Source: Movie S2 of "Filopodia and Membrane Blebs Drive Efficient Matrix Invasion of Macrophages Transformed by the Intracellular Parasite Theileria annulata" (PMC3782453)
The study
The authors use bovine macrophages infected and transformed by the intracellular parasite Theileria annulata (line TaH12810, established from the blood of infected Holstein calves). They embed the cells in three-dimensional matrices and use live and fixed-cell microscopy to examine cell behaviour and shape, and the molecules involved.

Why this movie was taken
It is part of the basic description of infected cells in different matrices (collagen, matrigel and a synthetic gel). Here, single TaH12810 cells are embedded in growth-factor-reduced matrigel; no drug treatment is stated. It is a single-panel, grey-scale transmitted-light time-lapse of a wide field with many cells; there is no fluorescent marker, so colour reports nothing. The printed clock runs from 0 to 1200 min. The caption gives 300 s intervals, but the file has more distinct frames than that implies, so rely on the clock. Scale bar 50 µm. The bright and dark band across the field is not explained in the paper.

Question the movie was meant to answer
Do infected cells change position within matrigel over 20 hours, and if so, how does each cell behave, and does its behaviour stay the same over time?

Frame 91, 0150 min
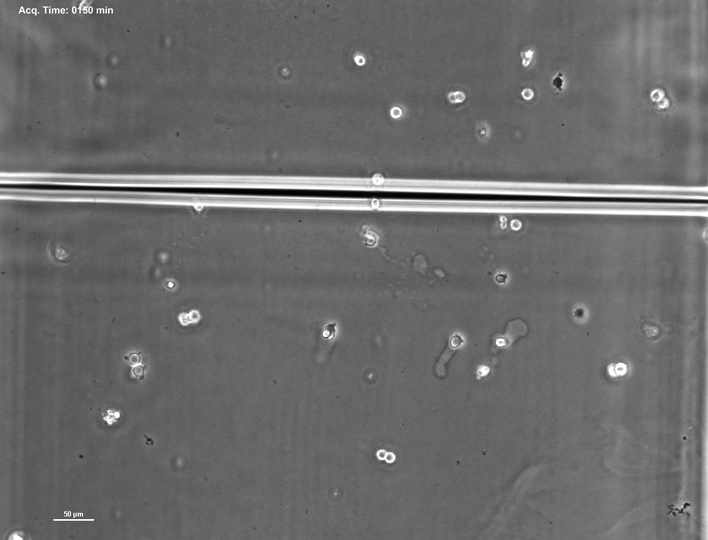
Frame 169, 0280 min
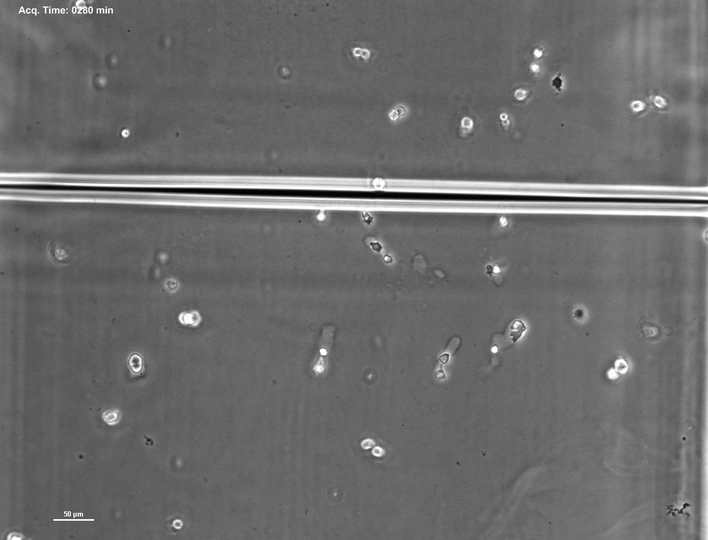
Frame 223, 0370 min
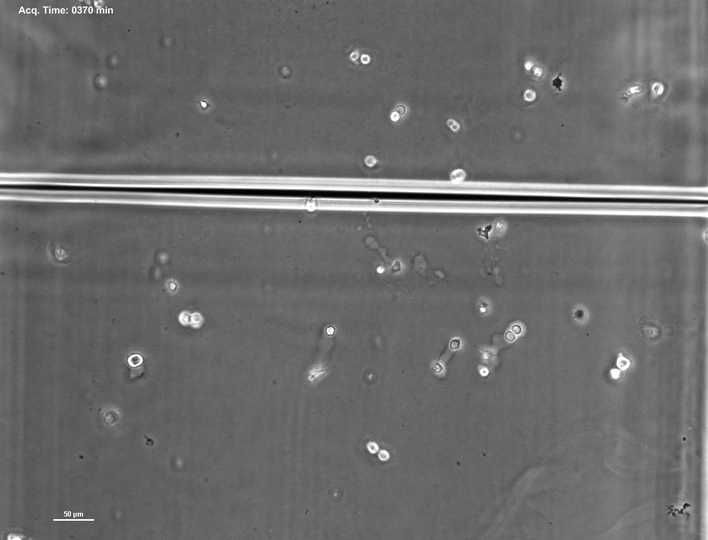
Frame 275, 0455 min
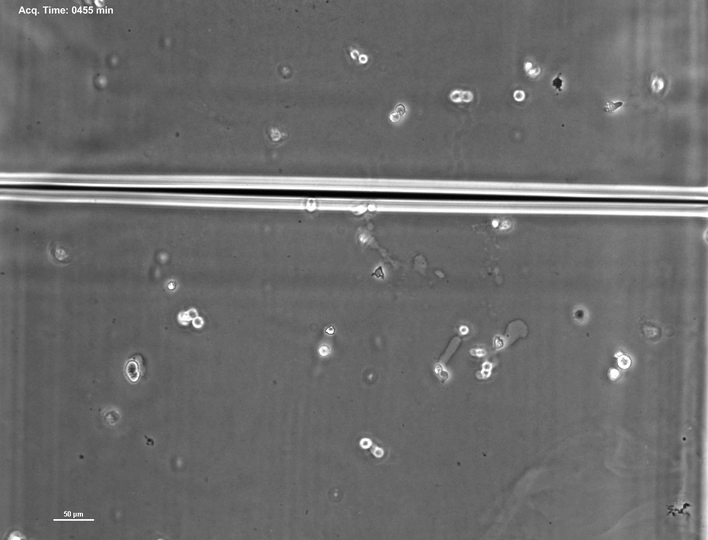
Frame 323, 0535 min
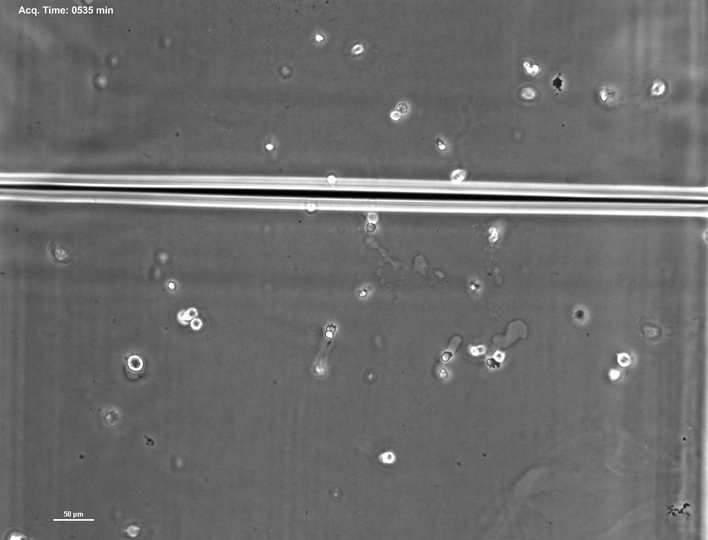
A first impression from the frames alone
A cell divides visually twice, returns to one outline twice, and ends enlarged. Seen: two bodies from about 70 min regain one outline by 245; two lobes again from 690 become one oval by 795, waisted with two dark centres at 880, then one round outline from 960 to the end, about 23 µm across by the notes. Established: binucleate infected cells occur in other Theileria lines, and the schizont engages the host mitotic and cytokinetic machinery. Inference: repeated failed or reversed cytokinesis, perhaps because a schizont spanning the cleavage plane is not parted. A strong rival is a doublet turning end-on, as the lower pair may do; a larger ring could then come from defocus of stacked cells.

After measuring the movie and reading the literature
A parasitised cell splits and re-merges twice
One parasite-infected cow macrophage held in gel pinches into two halves, regains one outline about three hours later, enlarges, pinches in two again ten hours after the first attempt, regains one outline again and ends larger, as if the last step of cell division had failed twice in a row.

What cannot be tested comes first: the movie has no DNA or membrane label and no depth, so nuclei, a retained bridge and the parasite's part are all unseen. The case is one cell with two splits, both reversed in outline.

The sequence is real. The cell sits in a small cavity and hardly moves. It rounds up, becomes oval at about 67 min and is two bodies at 70. They stay side by side for nearly three hours, then between 243 and 250 min collapse into one elongated body. This turns and changes shape until about 490 min, is round from 497 to 683 while enlarging, becomes a dumbbell at 687 and two rings at 690. By 800 min there is one outline; from 957 min it is round to the end.

Two other isolated cells split with the same fast change and did not reverse while watched, 0 of 2. A lower pair of cells shows what a doublet turning end-on looks like. Size alone does not settle it: the focal outline is 1.24-1.26 times its lobe, like a true division, but the control pair also reaches about 1.25 when half-overlapping. Duration does better: the pair looked round in 3 runs of about 7 min each, the focal cell for 190 and at least 133 min. Other numbers count against me: the two lobes of the second split sum to only 69-82% of the parent's cubed diameter, the first split gives no valid ratio, and between 250 and 490 min the merged body's projected area falls and rises as it turns. The paper's Fig S2A shows separate cells packed in one cavity, so a tightly packed pair keeps about 20%.

The paper's migrating cells are briefly an hourglass too, but there one lobe feeds the other and the body shifts. Here both lobes persist, after rounding and without travel.

I read this as cytokinesis that failed after furrowing in two successive cycles about 10.3 hours apart, about 70%. The proposed cause, a schizont not parted at the midzone, is untested.

The paper uses the movie for migration, and I found no mention of division in it. Failed cytokinesis is known here: 8% of infected TaC12 cells are binucleate at baseline, and furrow regression was filmed in uninfected cells overexpressing gp34; Plk1 inhibition also gives binucleate cells. What may be left as new is a probable repeat failure followed live in one infected cell without added protein or stated drug. There is no replicate in four other movies.

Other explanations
1. Two finished daughters pressed together or stacked in one cavity, both times. About 20%. For: adherent turning pairs elsewhere in the field; two dark centres; cells sharing a cavity in Fig S2A; half-overlap gives the same size ratio. Against: circular outline for 190 and at least 133 min, while the control pair managed about 7 min (3 of 3 runs); the clean round-to-dumbbell change at 683-690 min.

2. Re-fusion of fully separated daughters. About 5%. Same pixels; needs a midbody or membrane label.

3. Saltatory migration, where one mononucleate cell is an hourglass for a time (Figs 2B, 3, 5A; S7 two lobes at 48-144 min, one body by 168). About 3%. Against: there one lobe grows as the other shrinks and the body shifts; here both lobes stay, without net translocation, after rounding.

4. One daughter engulfed by the other. About 2%. No crescent or vacuole seen.

5. Defocus or drift. Under 1%.

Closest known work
Nearest: PMC2880791 (opened, passages): in T. annulata-transformed TaC12 cells binucleate cells rise from 8% to 25% with gp34 overexpression; live video of gp34-expressing uninfected BoMac cells shows ingression, then furrow regression to binuclear cells. Same: furrow regression, and a binucleate background in infected cells. Left as new: a live record, without added protein or stated drug, of probable failure twice running in one infected cell.

PMC2946958 (opened, passages): schizont on the central spindle; Plk1 inhibition gives binucleate TaC12 cells, with time-lapse. Differs: drug-induced absence of ingression.

PMC6033098 (opened, passages): TaMISHIP overexpression in uninfected BoMac, 2.5-fold binucleation.

PMC5566832 (opened, passages): CLASP1 at the schizont surface; no binucleation passage found.

PMC4751386 (opened, opening passages): RANKL-induced polyploidy of osteoclasts by incomplete cytokinesis; myeloid, no parasite.

PMC6715697 and PMC4936369 (search openings only): Toxoplasma and Salmonella with host cytokinesis failure. PMC4571092 (search opening only): matrix compliance and cytokinesis.

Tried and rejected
First crop was on the wrong cell. Lobe widths of the first doublet are unstable, so no ratio is claimed for split 1. The size-ratio test was downgraded because the control pair reaches 1.25 when half-overlapping; the duration test replaced it. Steady growth throughout was withdrawn: projected area falls and rises between 250 and 490 min. Global focus change and drift rejected. Migration hourglass judged unlikely. Whether cell B, waisted before 790 min, was itself binucleate was not resolved.

